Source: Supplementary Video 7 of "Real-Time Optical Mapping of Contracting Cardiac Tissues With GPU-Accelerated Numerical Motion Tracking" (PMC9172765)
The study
The authors test five open-source optical-flow algorithms, run on a graphics card, for tracking and cancelling tissue motion in fluorescence recordings of contracting hearts and heart-cell cultures.

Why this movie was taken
To show the processing on an isolated mouse heart in sinus rhythm, stained with the voltage-sensitive dye Di-4-ANEPPS, without contraction-blocking drugs. The camera recorded at 500 frames per second; playback rate, clock and scale are not given. Top row: fluorescence images. Bottom row: the same data with each pixel's brightness normalised over time, so grey level is relative, not absolute. The dye dims on depolarisation, so depolarised tissue should appear dark, but motion can also change brightness. Column A, set apart, appears to be the unprocessed recording; B to F are probably the five algorithms (Farnebäck, Lucas-Kanade, Brox, NVIDIA, TV-L1). Which letter is which is not stated.

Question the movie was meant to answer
How do the heart images and normalised maps compare between the original and the differently processed versions?

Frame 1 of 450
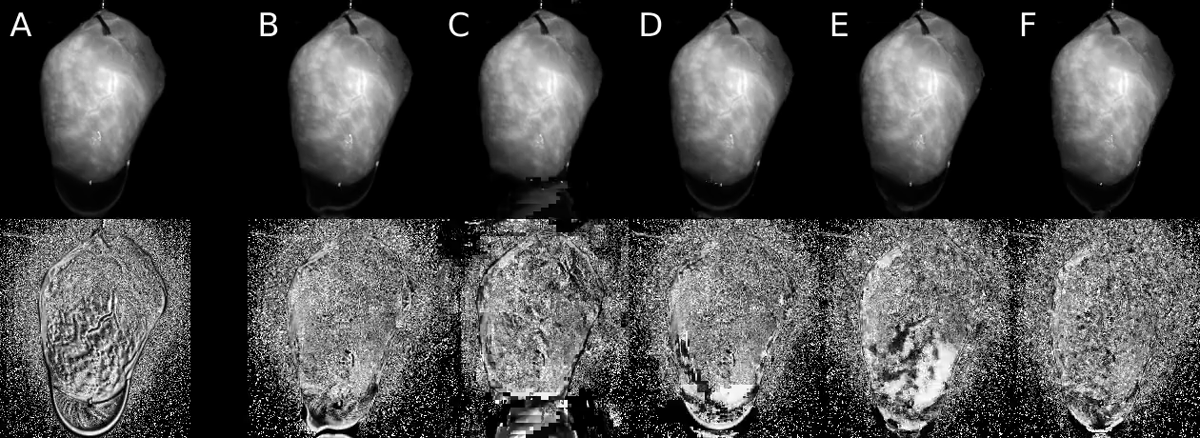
An isolated mouse heart is beating under its own pacemaker, with the tapered lower end of the ventricles probably being the apex. Normally the sinus node fires, the atria conduct, the atrioventricular node delays the impulse, and His-Purkinje fibres spread it rapidly through the ventricles. Each myocyte depolarises as sodium channels open; calcium entry then triggers calcium release from the sarcoplasmic reticulum, and the myofilaments shorten. Di-4-ANEPPS in the membrane dims on depolarisation, but because no blocker uncouples contraction, the wall also slides beneath each pixel and mimics voltage change. The experiment asks whether tracking the tissue can separate the two.

At this moment the unprocessed map is dominated by paired light and dark contours along the heart's outline and the mottled ventricular texture, the pattern expected when structured tissue is displaced from its usual position. The processed maps mostly lose this relief, and none shows a shared dark region over the ventricles, so the myocardium is probably near rest, though one frame cannot fix the phase of the beat. The light and dark patches over the lower ventricle in E have no match in the other versions, so they more likely reflect imperfect tracking than local electrical activity.

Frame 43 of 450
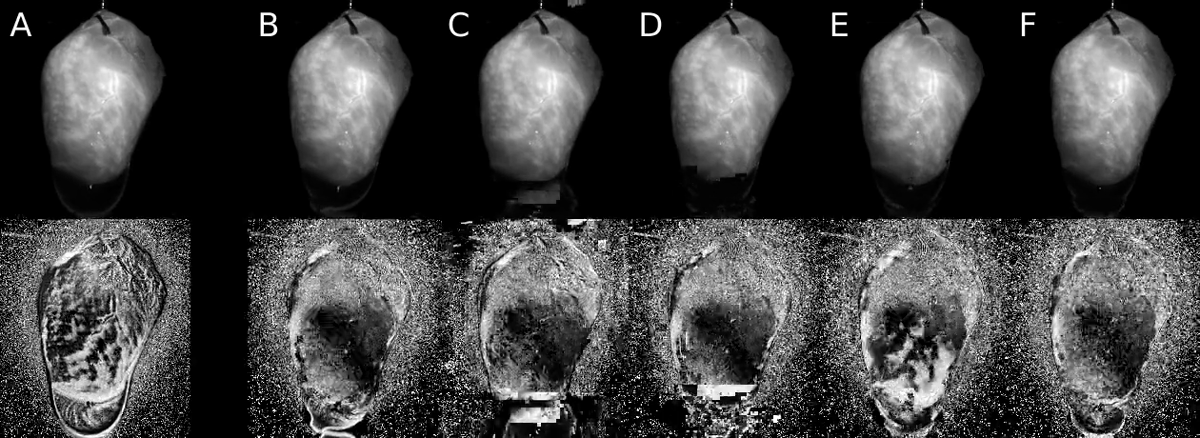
The ventricles fire a new beat after a brief event at the base. At frame 7 a small patch just below the suspension point darkens in all five processed maps and even in A, slides rightward and is gone within about three movie frames; this is probably atrial tissue depolarising. The ventricular wall then shifts until about frame 30 and holds still, as expected if atrial contraction adds to filling. About 35 frames after the patch (70 ms if every camera frame is shown), the low ventricle darkens, reaching mid-ventricle a frame later while the base stays light. The delay fits atrioventricular conduction, and the low start fits Purkinje delivery: in most adult mouse hearts the left ventricular surface fires first near the apex (PMC7957598).

Around frame 23 the maps had lightened from below upward, each region about 20 frames before its own upstroke. Grey is probably scaled within a moving time window that had just reached the coming upstroke, so this lightening is not evidence of repolarisation. In A, relief still breaks up the dark region, and E's patches again suggest residual motion.

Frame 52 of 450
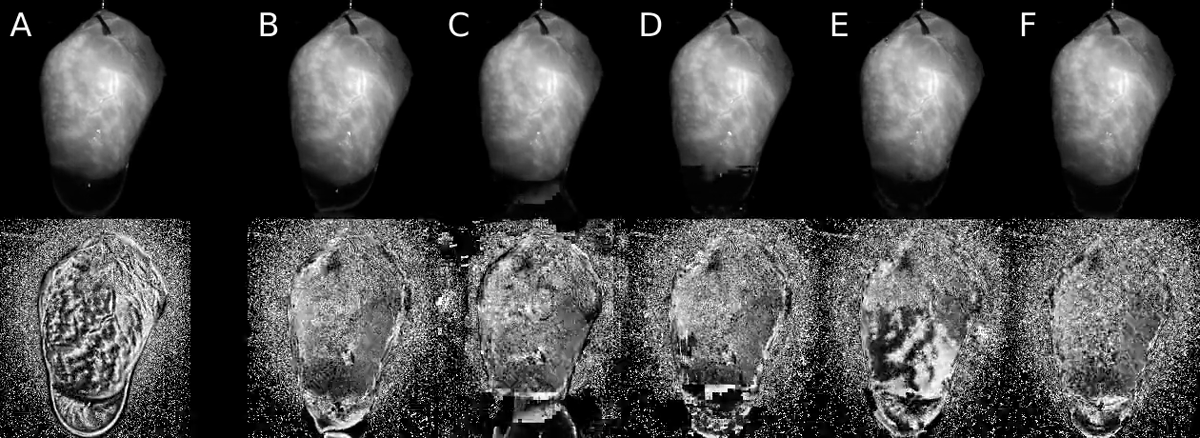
The depolarisation wave finishes crossing the visible ventricular surface, and the myocardium then starts repolarising. In B, C, D and F, the dark front runs from mid-ventricle to the base within about two movie frames, and the tissue behind it is already lighter. E shows the same advance only above its patchy lower ventricle. This apex-to-base direction strengthens the case for early activation from below, with gap junctions passing current ahead to recruit sodium channels.

Recovery follows quickly, then slows. In mouse ventricle, strong transient outward potassium current normally cuts the action potential to a brief spike with a low tail, which probably explains this fading. It is uneven: the upper-left ventricle lightens first, while the apical region and right-hand flank stay darker, perhaps because potassium currents differ by region, though residual motion could contribute.

Meanwhile A's relief becomes finer and rearranged, so the wall is moving, probably as calcium-driven contraction develops, and the sweep's aftermath is hard to read there.

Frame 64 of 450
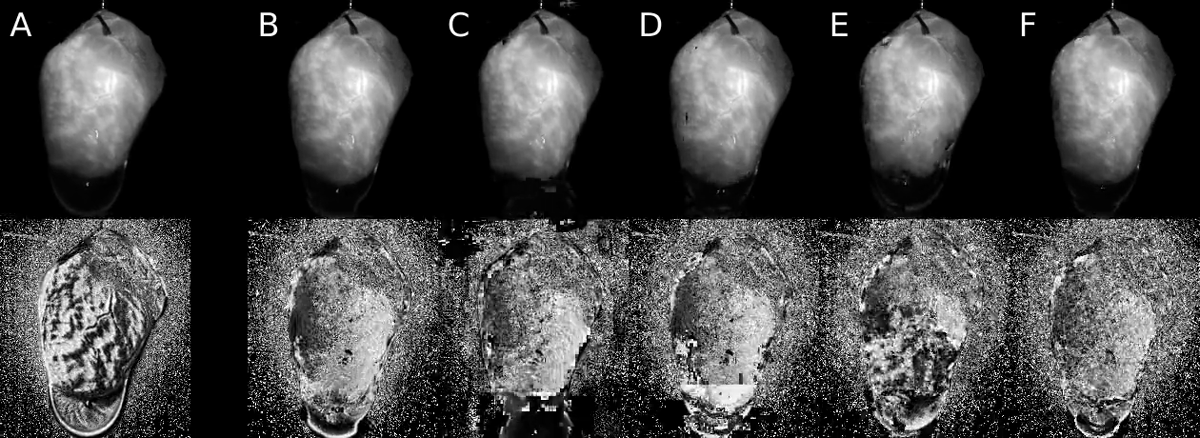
The ventricles are now probably in active contraction, and the wall's deformation reaches the optical signal even after tracking. At first the right-hand flank and then the apex, the last dark regions, fade toward the surrounding grey, which fits continuing repolarisation.

Near frame 55 a patch at the base darkens and slides rightward for about three movie frames. It lies where the brief patch preceded the ventricular beat, 48 frames earlier, so the same tissue, probably atrial, may be depolarising again. The ventricles fired only some ten frames before, so new ventricular excitation is unlikely; shading at contraction onset remains possible.

The right-hand and lower ventricle then becomes lightest while the left flank darkens, in B, C, D and F alike, without an advancing front. Shortening and twisting myocardium probably tilts one flank away from the lamp and the other toward it. Tracking restores position, but not the light each patch receives, so the uneven recovery I linked to regional potassium currents may partly be this effect.

A's relief coarsens as displacement grows, while E's lower ventricle breaks into new patches, consistent with failing tracking.

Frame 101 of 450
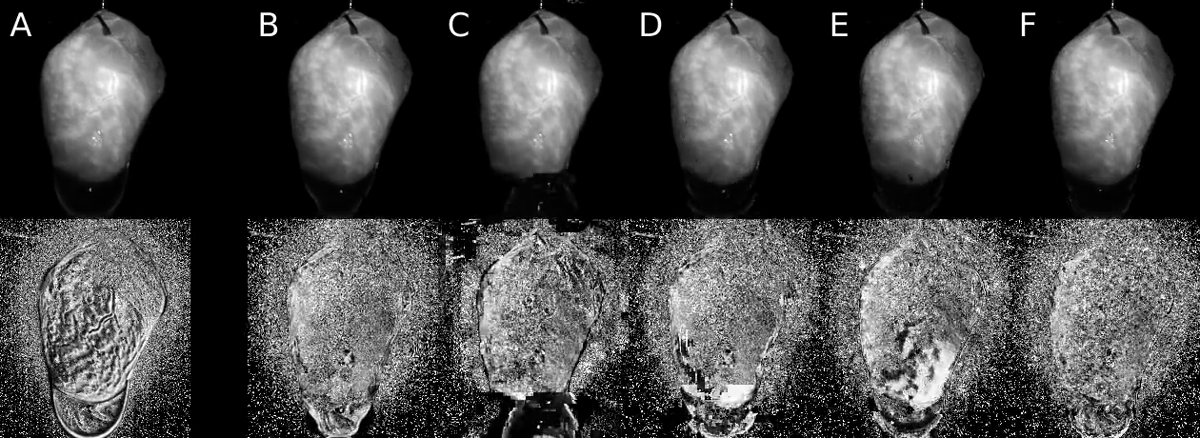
The ventricles pass from peak contraction into relaxation. Wall displacement and the maps' opposed flank shading both peak about 25 movie frames after the upstroke, roughly 50 ms if every camera frame is shown. The map shading then drops within about ten frames in B, C and F, less sharply in D, but the muscle has not relaxed that fast. In the stabilised heart images the flanks stay unequally bright until about frame 90, and the wall is half way back only near frames 92 to 100. The quick fade is therefore probably the moving normalisation adapting to a sustained contraction.

Underneath, the sarcoplasmic reticulum pump, which removes most cytosolic calcium in mouse myocytes, normally lets cross-bridges detach while titin and the matrix recoil. No dark front crosses the ventricles, so there is no sign of a new ventricular beat.

By the end the left flank is slightly lighter and the right slightly darker in B, D and E. This apparent reversal probably marks each flank regaining its usual light, judged against contracted values still inside the window. E's false patches shrink toward the apex but persist.

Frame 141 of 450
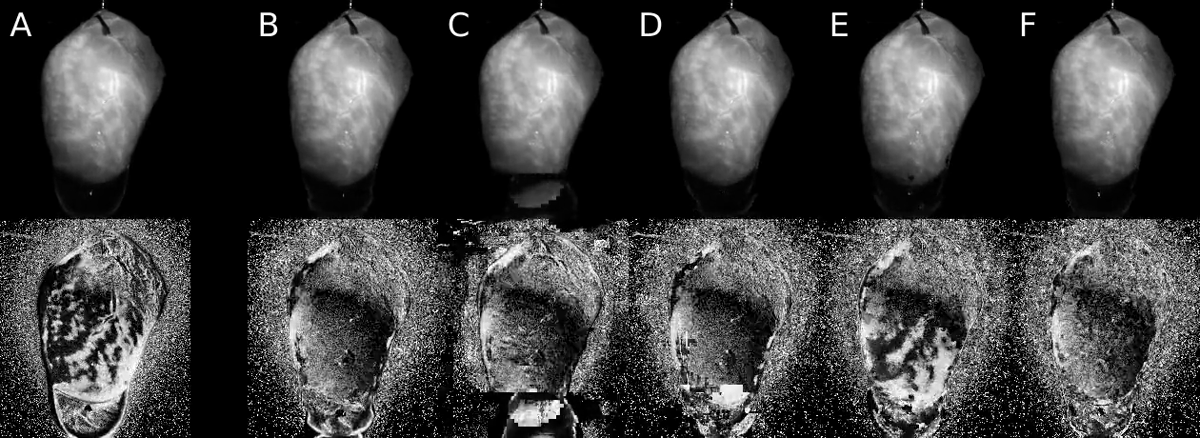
The heart completes a ventricular cycle, but its base appears to fire twice as often. The basal patch darkens again at frame 104, so its three appearances are evenly spaced by about 48.5 movie frames, while the two ventricular upstrokes lie 97 apart. Atrial tissue probably beats near 618 per minute, if every camera frame is shown, with only alternate impulses crossing the atrioventricular node. Such 2:1 conduction would leave the ventricles near 309 per minute. Atrioventricular block has been reported in mouse hearts stained with this dye (PMC8222999). No electrode confirms the patch's origin.

The ventricular wall then shifts from about frame 109 to 128 and nearly stops, fitting filling boosted by atrial contraction. The ventricles first darken low down, some 35 frames after the patch, as they did in the previous beat. By frame 141 all five processed maps share the dark territory, darkest below the light base, though E's patches interrupt it. The tissue behind is already lighter, as expected of early repolarisation behind a climbing front.

The maps' brightening near frame 120 again leads each region's upstroke by about 20 frames, so the normalisation window explains it.

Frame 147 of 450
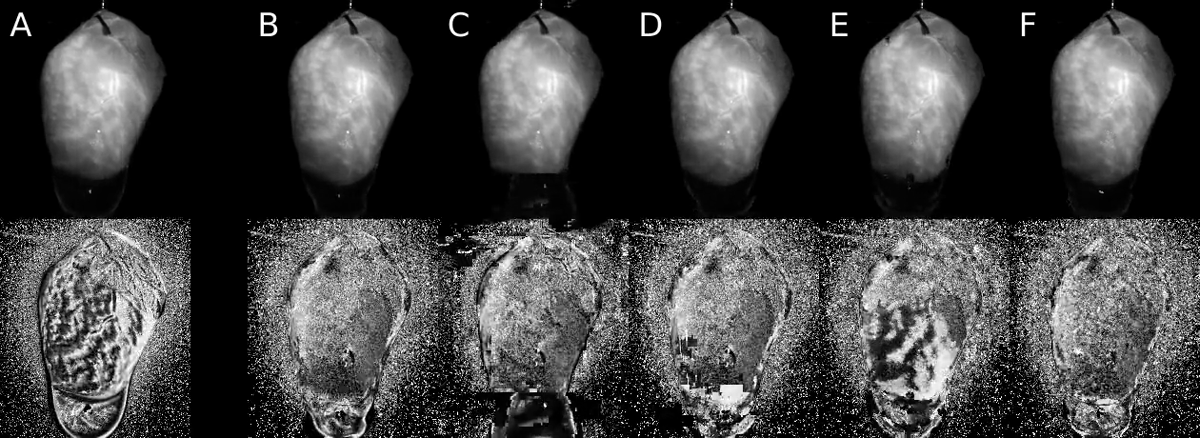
The ventricles complete activation and enter early repolarisation, repeating the previous beat's sequence. The depolarised front climbs from mid-ventricle to the base within one or two movie frames, and by the next the myocardium behind it has lightened in B, C, D and F. Sodium channels probably inactivate here as transient outward potassium current cuts the spike short. Lightening then slows: the upper-left ventricle leads, while the right-hand flank, behind a fairly sharp border, and the apical region stay darker. A small dark patch also lingers at the base near where the front ended.

A's relief barely changes during the sweep, then turns finer over the last few frames. Excitation thus precedes most of the new motion, as expected while calcium release and cross-bridge attachment catch up. Because the flank border appears before that rearrangement, I now favour regional repolarisation over tilt for this early unevenness, perhaps reflecting different potassium-current densities. E's lower ventricle remains unreadable.

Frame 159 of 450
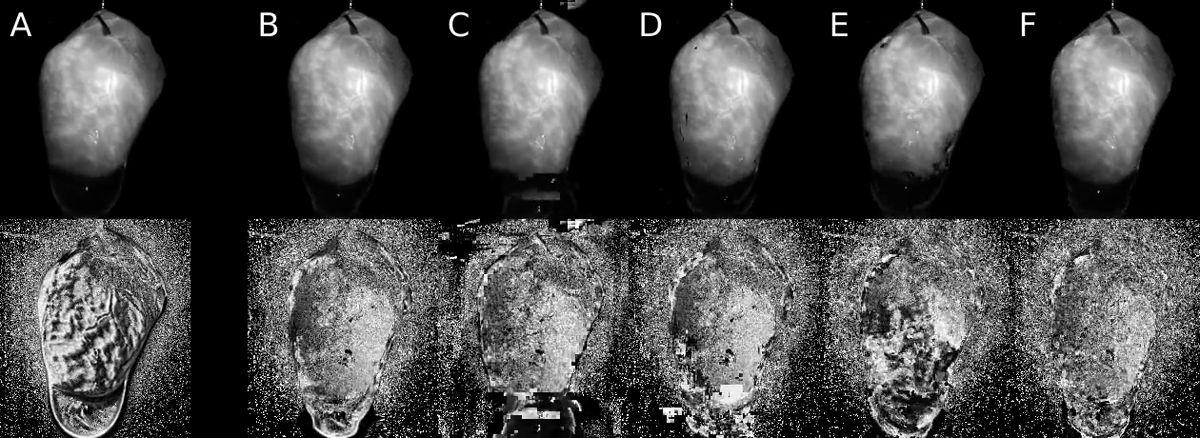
The ventricles move from early repolarisation into contraction, repeating the previous beat's sequence. The right-hand flank loses its dark shading first and the apical region follows. That order fits regional differences in potassium current, although the wall is already moving.

A dark patch then appears at the base near frame 153 and spreads toward the right over two or three movie frames, in B to E and faintly in F. It comes 48 frames after the patch that preceded this beat and lies at the same site, so four appearances now keep an even beat at twice the ventricular rate. That regularity favours atrial tissue depolarising on its own clock over late ventricular activation or shading. The ventricles have only just fired, and no front enters them, as expected of an impulse blocked in the atrioventricular node.

From there the right flank brightens steadily and the left darkens, also without a front, while A's fine relief coarsens. Calcium-activated cross-bridges are probably shortening and twisting the wall, changing its lighting. E's lower ventricle fragments again, and small gaps open in D's and E's heart images, consistent with deformation straining the tracking.

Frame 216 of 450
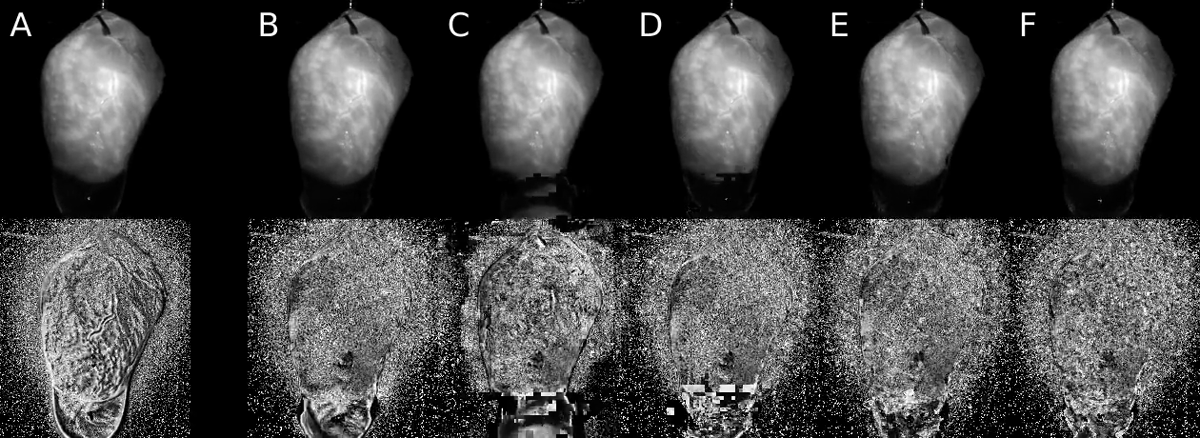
The ventricles pass from peak contraction into relaxation, repeating the previous beat. Displacement and opposed flank shading are greatest about 25 movie frames after the upstroke (some 50 ms if every camera frame is shown). The map shading fades within about ten frames in B, C and F and more slowly in D, yet the flanks stay unequally bright in the stabilised images and half-recover only some 52 to 55 frames after the upstroke. The wall returns gradually too, probably as calcium reuptake lets cross-bridges detach and stored elastic energy recoils it; the normalisation exaggerates the speed. The later faint reversal of shading again fits the flanks regaining their usual light.

At frame 201 the base darkens for the fifth time, 48 to 49 frames after the last, and the dark spot moves rightward as before. No ventricular front follows within this interval, which is expected given the earlier 35-frame delay. The wall's return then quickens, probably as atrial contraction adds to filling.

A's relief finally weakens, and E's false patches vanish with it. C, however, now shows fine contours the others lack, so tracking errors need not be largest at peak contraction.

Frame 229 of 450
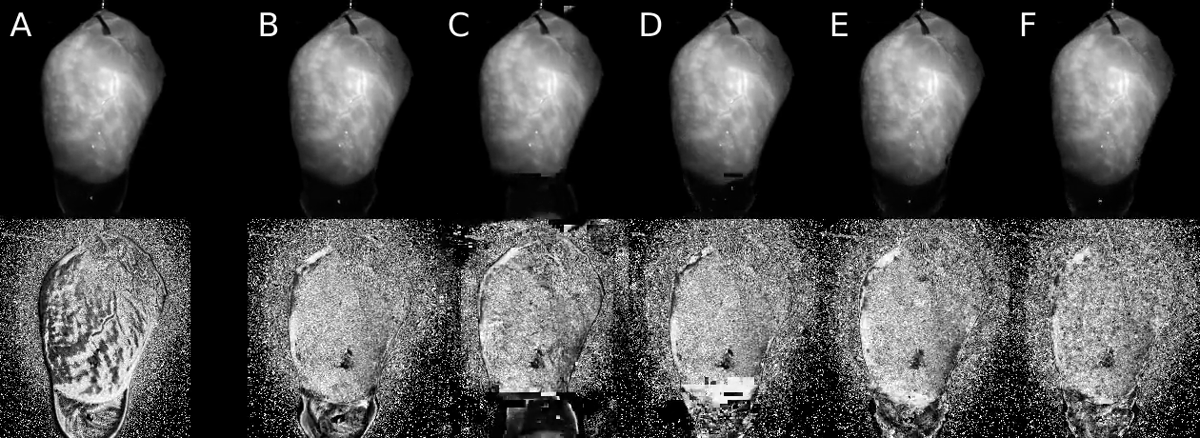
The ventricles are in late diastole, and the wall finishes shifting toward its pre-beat position. In the heart images this shift slows and nearly stops by about frame 227. No dark front appears, so the motion precedes ventricular excitation. It follows the basal activation at frame 201 by a few tens of milliseconds, if every camera frame is shown, which fits atrial contraction pushing fluid into relaxed ventricles, on top of passive filling.

Meanwhile the processed ventricles lighten. In B and D the lower half brightens first, behind a nearly horizontal border, and the rest follows within a few movie frames. In both earlier beats the same border climbed about 20 frames ahead of each region's upstroke, along the route the voltage wave later took. It therefore probably shows the normalisation window reaching the next upstroke, and neither repolarisation nor a change in lamp light is needed.

A bright strip then grows along the upper-left margin near the base in all processed maps, perhaps where a moving atrial appendage or the ventricular edge escapes tracking. A's relief strengthens while C's false contours mostly fade.

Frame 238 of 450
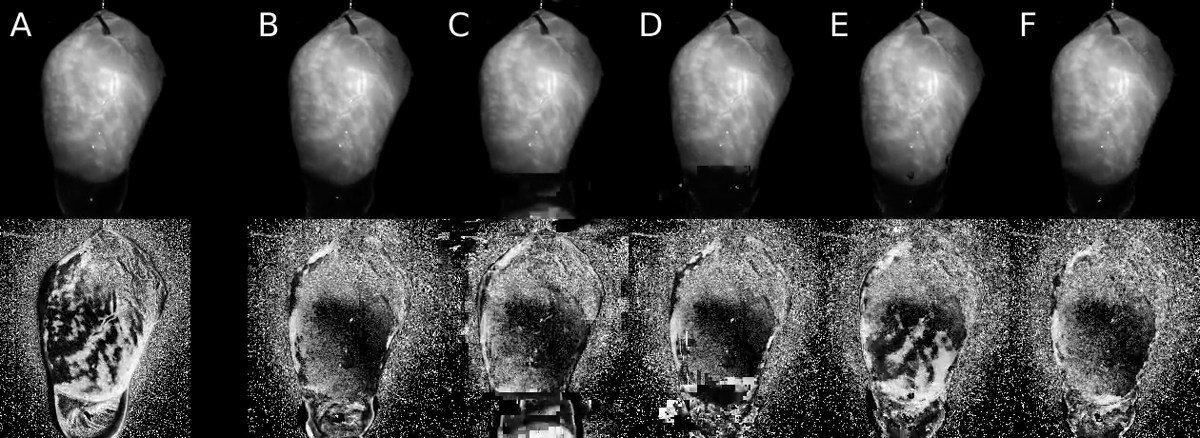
The ventricles fire their third recorded beat, and an early stage of activation is clear. The myocardium is still light and nearly even in B, D and F until just before the upstroke. Within about two movie frames it darkens low on the left flank and down toward the lower right, and one frame later the dark territory reaches mid-ventricle with the base still light. By then the lower left flank and apex are already paler, probably repolarising behind the front. Purkinje fibres probably excite several inner-wall sites almost together, so waves reach the surface at separate places and merge before climbing baseward.

First darkening comes about 36 movie frames after the basal activation at frame 201, close to the earlier delays. The ventricular interval is again about 97 frames. Steady delays at half the basal rate support fixed 2:1 atrioventricular conduction.

The wall is nearly still in the heart images until the upstroke, so most filling motion is already over. A's strengthening relief and E's returning patches may partly reflect contraction just ahead, entering the normalisation window. The right flank's gradual, sharp-edged darkening in C also precedes the upstroke, so it is probably not excitation.

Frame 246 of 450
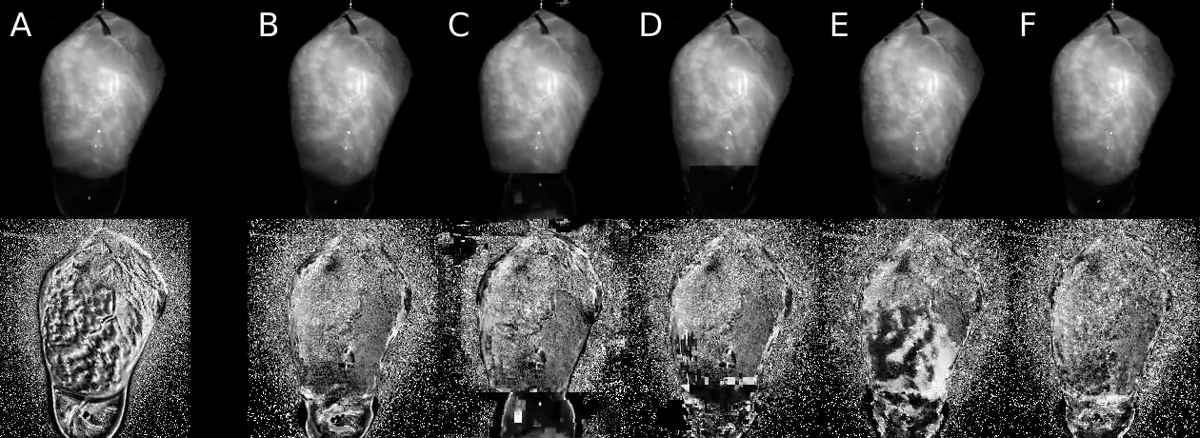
The ventricles finish depolarising and enter early repolarisation for a third time. The dark front climbs from mid-ventricle to a band near the base within one movie frame in all processed maps, and two frames later that band has gone, with the left and upper ventricle palest. Sodium channels probably inactivate here as transient outward potassium current cuts the spike short. Recovery is again uneven: the right-hand flank and apical region lag, and a small dark patch lingers at the base where activation ended.

The flank's border stays sharp, and I earlier read it as regional repolarisation. Gap junctions normally blur such steps between coupled myocytes, and a similar edge appeared before this upstroke, so motion or the normalisation probably sharpens it.

A's relief barely changes during the sweep, then turns finer, as expected if calcium-driven shortening lags excitation. C's brief left-sided contours arise with that rearrangement, suggesting that contraction onset momentarily outruns its tracking.

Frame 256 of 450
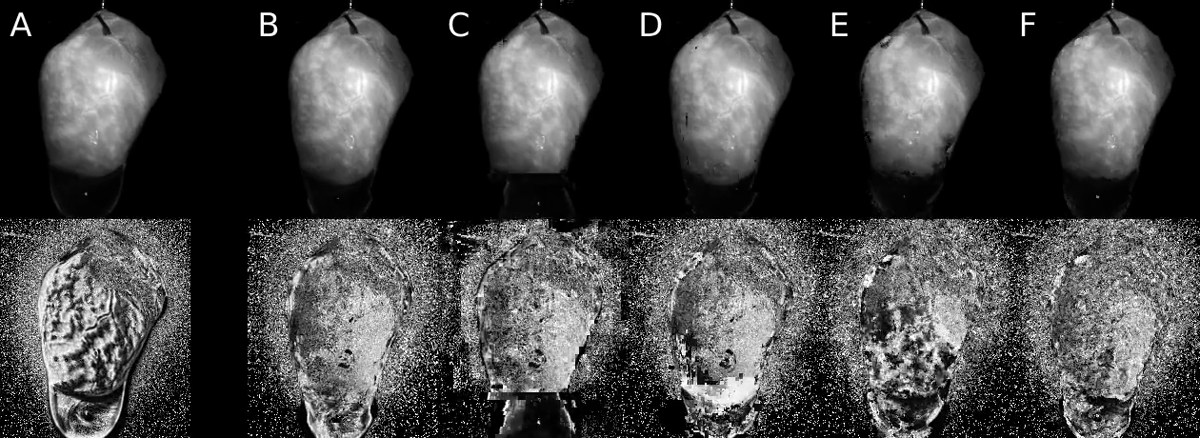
The ventricles pass from early repolarisation into contraction, while the base fires again out of step with them. The apical region is still darker when the right-hand flank loses its dark shading, which fits unfinished recovery there. The small patch lingering since the sweep fades, and separately a dark spot appears at the base near frame 249 and spreads as an arc toward the upper right before vanishing by about frame 252.

This is the sixth basal event at an even spacing of about 48.5 movie frames, half the ventricular interval. It is clearest in B to E and faintly visible in A. Atrial depolarisation is the likeliest cause, since late ventricular activation would not also explain the patches that precede each beat. No ventricular front follows here, so this impulse probably meets a refractory atrioventricular node.

The right flank then brightens and the left darkens without a front, while A's fine relief coarsens. Calcium-activated cross-bridges are probably shortening and twisting the wall, turning its flanks relative to the lamp. E's patches fragment, and gaps reopen in D's and E's heart images, so deformation again strains tracking at this phase.

